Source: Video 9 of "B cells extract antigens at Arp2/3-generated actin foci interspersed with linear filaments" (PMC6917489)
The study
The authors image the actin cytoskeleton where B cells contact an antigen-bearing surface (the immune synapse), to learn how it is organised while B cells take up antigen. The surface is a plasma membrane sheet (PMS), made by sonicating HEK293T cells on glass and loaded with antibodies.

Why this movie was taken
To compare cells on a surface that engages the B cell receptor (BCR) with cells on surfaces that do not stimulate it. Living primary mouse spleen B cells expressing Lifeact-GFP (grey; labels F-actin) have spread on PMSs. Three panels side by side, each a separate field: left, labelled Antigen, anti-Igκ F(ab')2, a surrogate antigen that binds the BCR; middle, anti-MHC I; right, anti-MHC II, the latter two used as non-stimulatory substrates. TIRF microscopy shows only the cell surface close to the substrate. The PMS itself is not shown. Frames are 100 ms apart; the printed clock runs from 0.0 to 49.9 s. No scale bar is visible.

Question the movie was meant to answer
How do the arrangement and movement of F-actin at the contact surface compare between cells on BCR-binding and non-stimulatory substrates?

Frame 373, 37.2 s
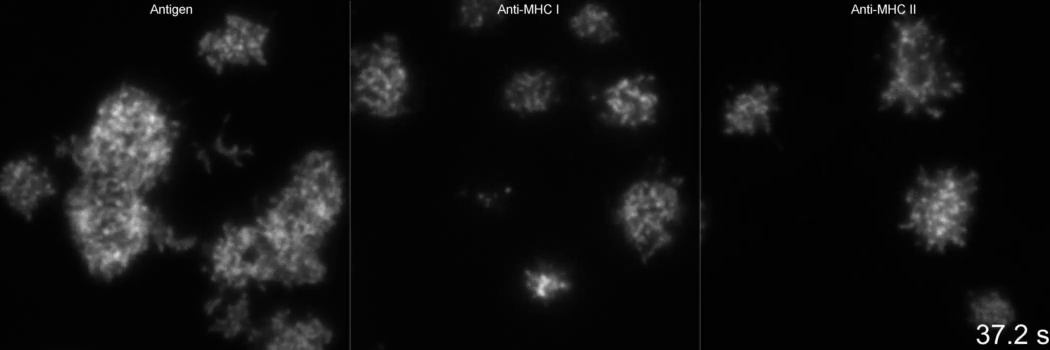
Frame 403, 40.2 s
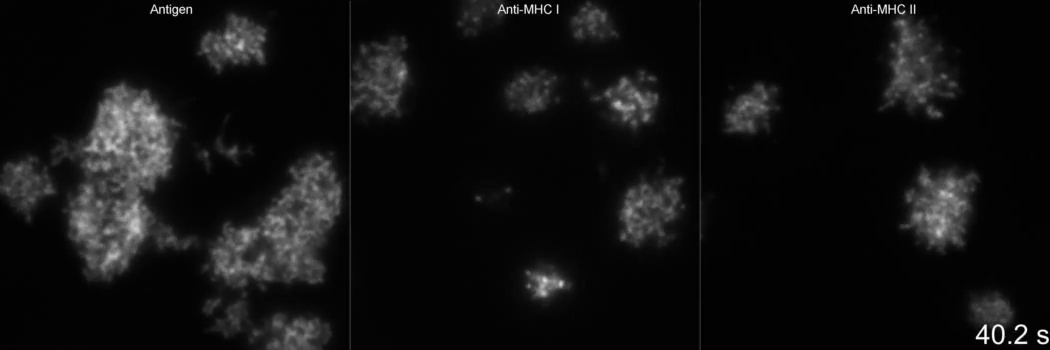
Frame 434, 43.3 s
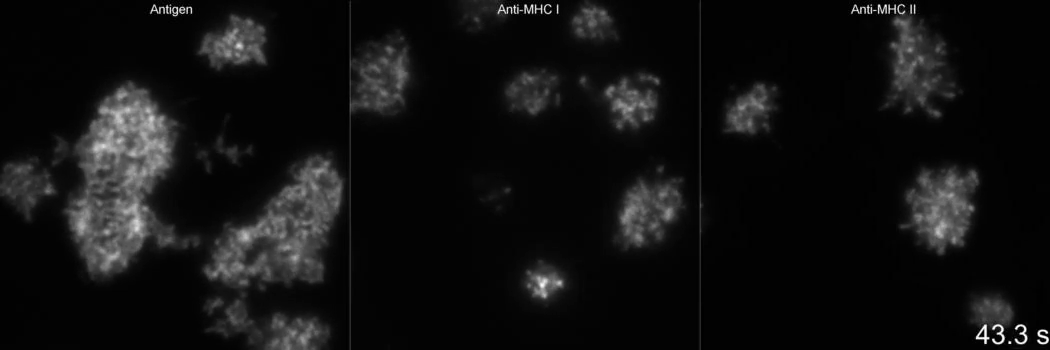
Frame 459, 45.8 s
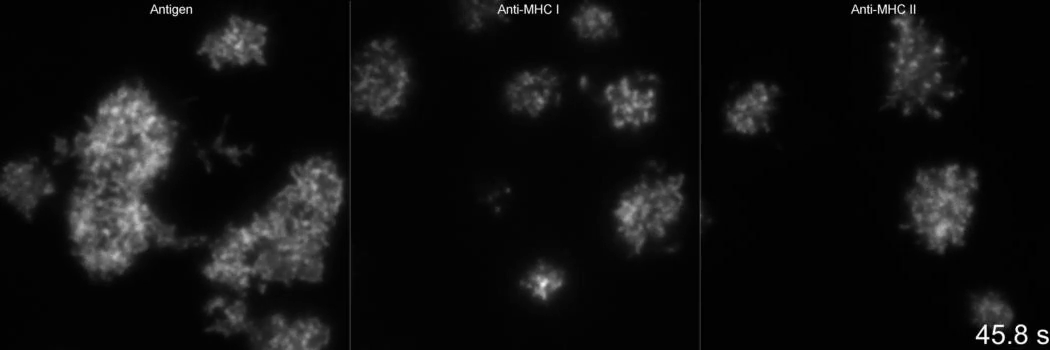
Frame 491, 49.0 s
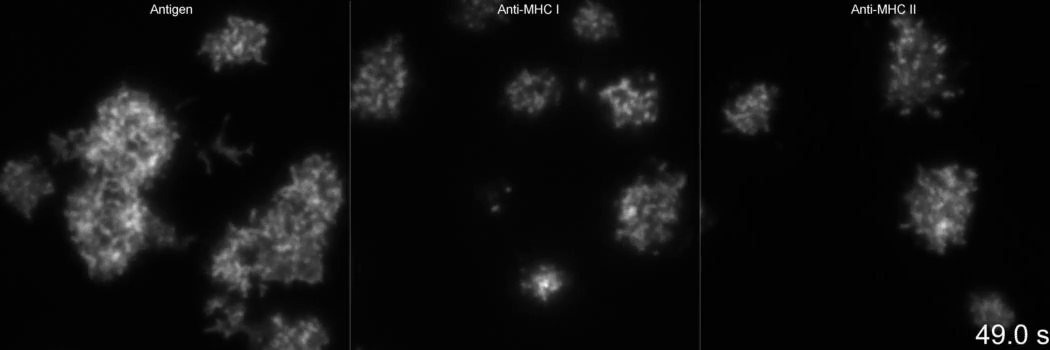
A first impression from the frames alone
A transient, regularly spaced array of parallel actin strands forms at a cell-cell junction. Seen: the zone between the two cells changes from thin, irregular mesh to several short, roughly parallel strands. The strands lie along the junction, are most regular near 42.7 s, and lose their spacing by 44.6-45.8 s. A shorter-lived parallel set appeared near the same junction at about 9.6 s with a different orientation. Elsewhere the contacts look disordered, with foci, short strands and gaps, so order of this kind is unusual. Inference: it could be membrane pleats where two contact edges press together, interdigitated protrusions, or filaments briefly aligned by tension across the junction. The background describes the contact with the antigen sheet and says nothing about actin coordinated between neighbouring B cells.

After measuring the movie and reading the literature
Brief actin stripes where two B cells touch
Where two immune cells press together, a few short actin strands line up along the seam for about two seconds, but equally strong alignment occurs in about one in eight places elsewhere in the same field and was not repeated at the other cell contacts examined.

The tests that could show coordination between neighbouring cells (two-colour cells, a membrane dye, myosin inhibition at a seam) cannot be run on this movie. The tests that could be run for unusual order and regular spacing came out against the claim.

Two B cells spread side by side on the antigen sheet meet at a narrow, dim neck. The first reader saw regular parallel actin strands form there and dissolve within seconds. The strands are there: three or four short ones lie along the seam around 42-43 s. Local orientation order stays above 0.38 for 18 consecutive frames, peaks near frame 430, then falls. Brightness and repeated frames do not explain it.

What fails is the claim that this is special. With the same measure, 17 of 136 interior windows reach the same order at some time, and 13 of 44 spaced windows have comparable episodes of a second or more. In the peak frame itself, 9-14% of windows match the seam. Spacing is uneven, 8-13 pixels, and 34 of 37 control windows reach a stronger periodic peak. The pattern is not newly made either: the banded profile resembles the episode's through the whole movie (correlation 0.74-0.99), though without the central dark gap it varies more (0.43-0.99). The earlier set at 9.6 s is not supported.

I had first thought persistence set the seam apart. It is high: correlation 0.70 after 20 s, above all 40 spaced controls. But 3 of 387 densely sampled windows match it, and 4 of 40 do once the dark gap is left out. Most of it is therefore a slow gap, probably the boundary between the two cells (inference). The published figure of this field shows a dim, patchy membrane sheet near the neck, so the substrate may contribute.

None of 3 other close pairs repeats the array. The right-hand pair here and the upper pair in Video 10 are ordered as two bright edges flanking a gap; the lower pair in Video 10 is not ordered. Videos 4 and 8 have no clearly touching pair.

In the passages and figures I read, the paper describes fibres that appear stochastically and does not discuss seams. The nearest opened paper reports sparse, transient actin arcs in B cells on anti-IgM alone. What remains new is one event at one seam. The observation is partly right, its cause is untested, and I score it low.

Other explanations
Cell-edge actin along each border with a gap between (about 17% as the sole cause; probably part of the persistent component). For: 2 of 3 other close pairs are edges flanking a gap. Against: 3-4 bands here, not two.
Substrate patterning (about 7%). For: fixed position; the PMS looks dim and patchy near the neck. Against: no band-like PMS seen; the figure is small and could not be registered.
Pleats, interdigitated protrusions or tension-aligned filaments coordinated across the junction (about 4% together). For: seam-parallel orientation. Against: facing protrusions would usually cross the seam (established geometry); neck width shows no clear change (63-73 px); 0 of 3 other pairs. Untested: no membrane dye, two-colour cells or myosin inhibition at a seam.
Codec or display artefact (about 2%): a check.

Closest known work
PMC9142150 (passages opened) is nearest: primary mouse B cells on anti-IgM alone show sparse, transient actin arcs in about 30% of cells, and dense arcs with ICAM-1. Same: brief aligned actin strands in B cell contacts. Differs: concentric arcs within one synapse on coated glass. PMC6917489 (source, passages opened): same cells and stochastic short fibres. What is left as new is only the position, along one seam between two cells, in one event. PMC8236648 and PMC10715734 (not opened, abstract openings only): B cell synapse foci or pods. Searches on B cell-B cell contacts returned nothing closer.

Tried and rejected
Periodicity as the distinguishing feature: 34 of 37 controls exceed the seam. Persistence as a seam property: weakened by dense sampling (7 and 3 of 387) and by leaving out the gap (3 and 4 of 40), and not repeated at the right-hand pair (0.62, 0.51) or Video 10 lower pair (0.61, 0.55); Video 10 upper pair 0.72, 0.65 is high. Neck narrowing as trigger: no clear change. Brightness: r = -0.09. Alignment at 9.6 s: coherence 0.19. One script failed on import and was rerun. PMS registration not possible from scripts.

